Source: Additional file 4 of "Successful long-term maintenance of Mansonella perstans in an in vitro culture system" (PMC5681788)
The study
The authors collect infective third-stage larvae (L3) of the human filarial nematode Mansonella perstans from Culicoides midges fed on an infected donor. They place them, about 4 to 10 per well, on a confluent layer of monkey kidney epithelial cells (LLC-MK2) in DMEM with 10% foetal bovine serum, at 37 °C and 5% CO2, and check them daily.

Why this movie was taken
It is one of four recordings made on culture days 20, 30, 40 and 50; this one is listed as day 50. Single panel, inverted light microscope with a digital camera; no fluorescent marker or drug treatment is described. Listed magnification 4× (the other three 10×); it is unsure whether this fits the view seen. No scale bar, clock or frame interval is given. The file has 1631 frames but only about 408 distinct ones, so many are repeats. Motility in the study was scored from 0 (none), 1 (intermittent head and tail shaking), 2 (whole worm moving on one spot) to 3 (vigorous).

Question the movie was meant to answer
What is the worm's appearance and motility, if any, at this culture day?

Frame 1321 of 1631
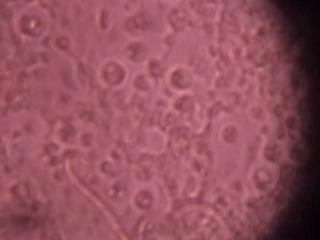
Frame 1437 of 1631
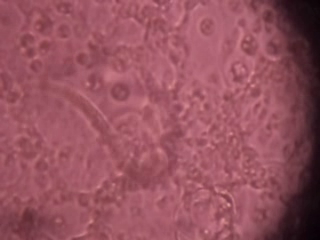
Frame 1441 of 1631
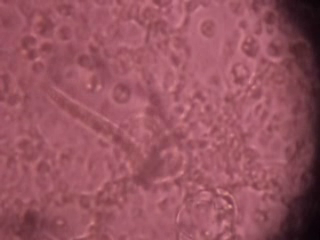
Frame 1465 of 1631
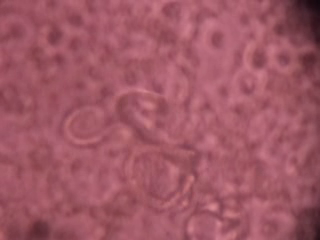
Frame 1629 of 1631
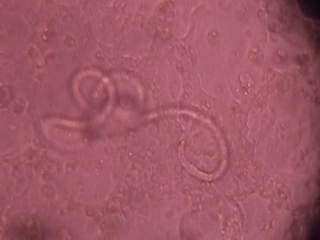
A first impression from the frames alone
A thin-lined, transparent coil near the worm could be a cast cuticle or the remains of another larva. The frames show a compact, wrinkled, thin-lined ring with bright folds. It keeps its place among the feeder cells while the worm thrashes nearby. It was sharp when the cells were soft, so part of it stands above them, and with the cells in focus it shrinks to one smooth curved border with granules. Filarial L3 are known to shed a cuticle when they moult to L4. A shed cuticle here would be direct evidence of development in culture, which motility cannot give. This identity is a guess: a swollen dead feeder cell, a vacuole, a dead larva or debris could look alike, and no shedding is seen.

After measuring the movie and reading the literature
Clear ring near worm: not shown a skin
One clear, stationary ring with bright folds lies near the cultured worm, but most of its wall lacks the paired edges of a worm-width tube, so it is more likely a swollen feeder cell or debris than a shed worm skin, though its identity was not tested.

The tests that would name this object, a nuclear stain, higher magnification and a worm-free well, cannot be run on this file. What follows concerns one object in one of four movies.

If infective larvae develop in culture they must shed their cuticle, and an empty skin beside a worm would be direct evidence. The first reader asked whether a thin-lined, transparent object near the day-50 worm could be one.

The object is real. It enters at frame 1333, earlier than listed, and stays put to within a pixel at sampled frames 1390-1432 while the worm thrashes; it is sharp while the cells are soft. The best views, frames 1336-1384, were not used by the reader.

There it does not look like a coil. The ring is a closed circle about 36 px across, with a faceted clear compartment against its lower side and bright folds on the right inside a curved outer border. The living worm is a tube: 11 of 14 short cuts show two dark edges, 8.5-11.5 px apart in all nine cuts of three frames. The same test on the ring finds a second line 6-12 px away in only 4-5 of 12 sectors, some inside and some outside the wall. This argues against a continuous tube of worm width. It is not clean, though: two lower sectors keep a line about 8 px outside in three frames, so a short or crumpled piece of cast remains possible.

About eight rounded cells with bright vacuoles lie in frame 1210, but none of the eight reaches the size of the ring. I therefore favour a large vacuolated or blebbing feeder cell, or a cluster, at only about 55%. Debris, including midge tissue, follows at 20%, a cast at 15% and a dead larva at 7%. The form and position are seen; identity and cause are untested. The other three movies show no matching object or clear cast in the frames viewed.

The paper reports moulting and plots its timing, with a small late value near day 49, but neither of its two figures shows a cast. In related worms the event is documented: a Loa loa cast is pictured from work using the same feeder cells (caption read), and casts are counted to score moulting in Onchocerca volvulus. Even the favourable reading would add one picture of a known event. The likelier readings, an ageing feeder cell or debris, are ordinary.

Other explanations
Cast cuticle: about 15%. For: transparent, thin, folded; second line 6-12 px from the wall in 4-5 of 12 sectors; the paper reports moulting, with a small value near day 49. Against: the pair is missing in 7-8 of 12 sectors and switches side, no ends, no shedding seen. A crumpled cast cannot be excluded at 320 x 240 px.
Debris, including midge tissue or a bubble in debris: about 20%. For: larvae came from dissected midges and were only washed; refractile; larger than the vacuolated cells counted. Against: a granular outer arc is in focus with the cells.
Dead or coiled second larva: about 7%. For: several larvae per well and 31.7% immotile by day 50. Against: no worm-width body, gut or ends.
Optical or compression artefact: about 3%. Against: it stays fixed among the cells through stage and focus changes.

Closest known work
Nearest opened: PMC5930665 (passages), Loa loa L3 on LLC-MK2 cells; the caption of Fig 9b reads as a cast cuticle from a moulted L3. Same feeder cells and parasite group, another species, identified cast; image not viewed.
PMC7899360 (opened): Onchocerca volvulus on LLC-MK2 cells; moulting rate calculated by counting casts.
PMC12133980 (opened, passages): Dirofilaria immitis; a fully detached cuticle defines the moult.
PMC7650553 (abstract only, not opened): vacuolization in SV40 infection; shows only that vacuolated cells are a known phenomenon, no virus is implied here.
PMC5681788 (source, opened): reports moulting, shows no cast.
Left as new: nothing shown; at most one unidentified object.

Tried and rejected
My first claim that the ring has no second line at worm-width spacing was too strong: the sector test found one in 4-5 of 12 sectors. Searched the earlier movie for a second copy: none above r=0.47. Looked for tubular casts in the other movies: nothing clear; pale lines in movie 3 are too blurred to name. Circle fits at frames 1399-1420 (43-61% of points within 1.5 px) were not used because the ring nears the frame edge; frame 1342 fitted less tightly (median residual 1.0 px). The radial worm width at frame 1606 hit the edge of its search range and was not used. Three of 14 worm cuts failed to give two edges on either side of the body, so the control is imperfect. No size in micrometres, as there is no scale bar.

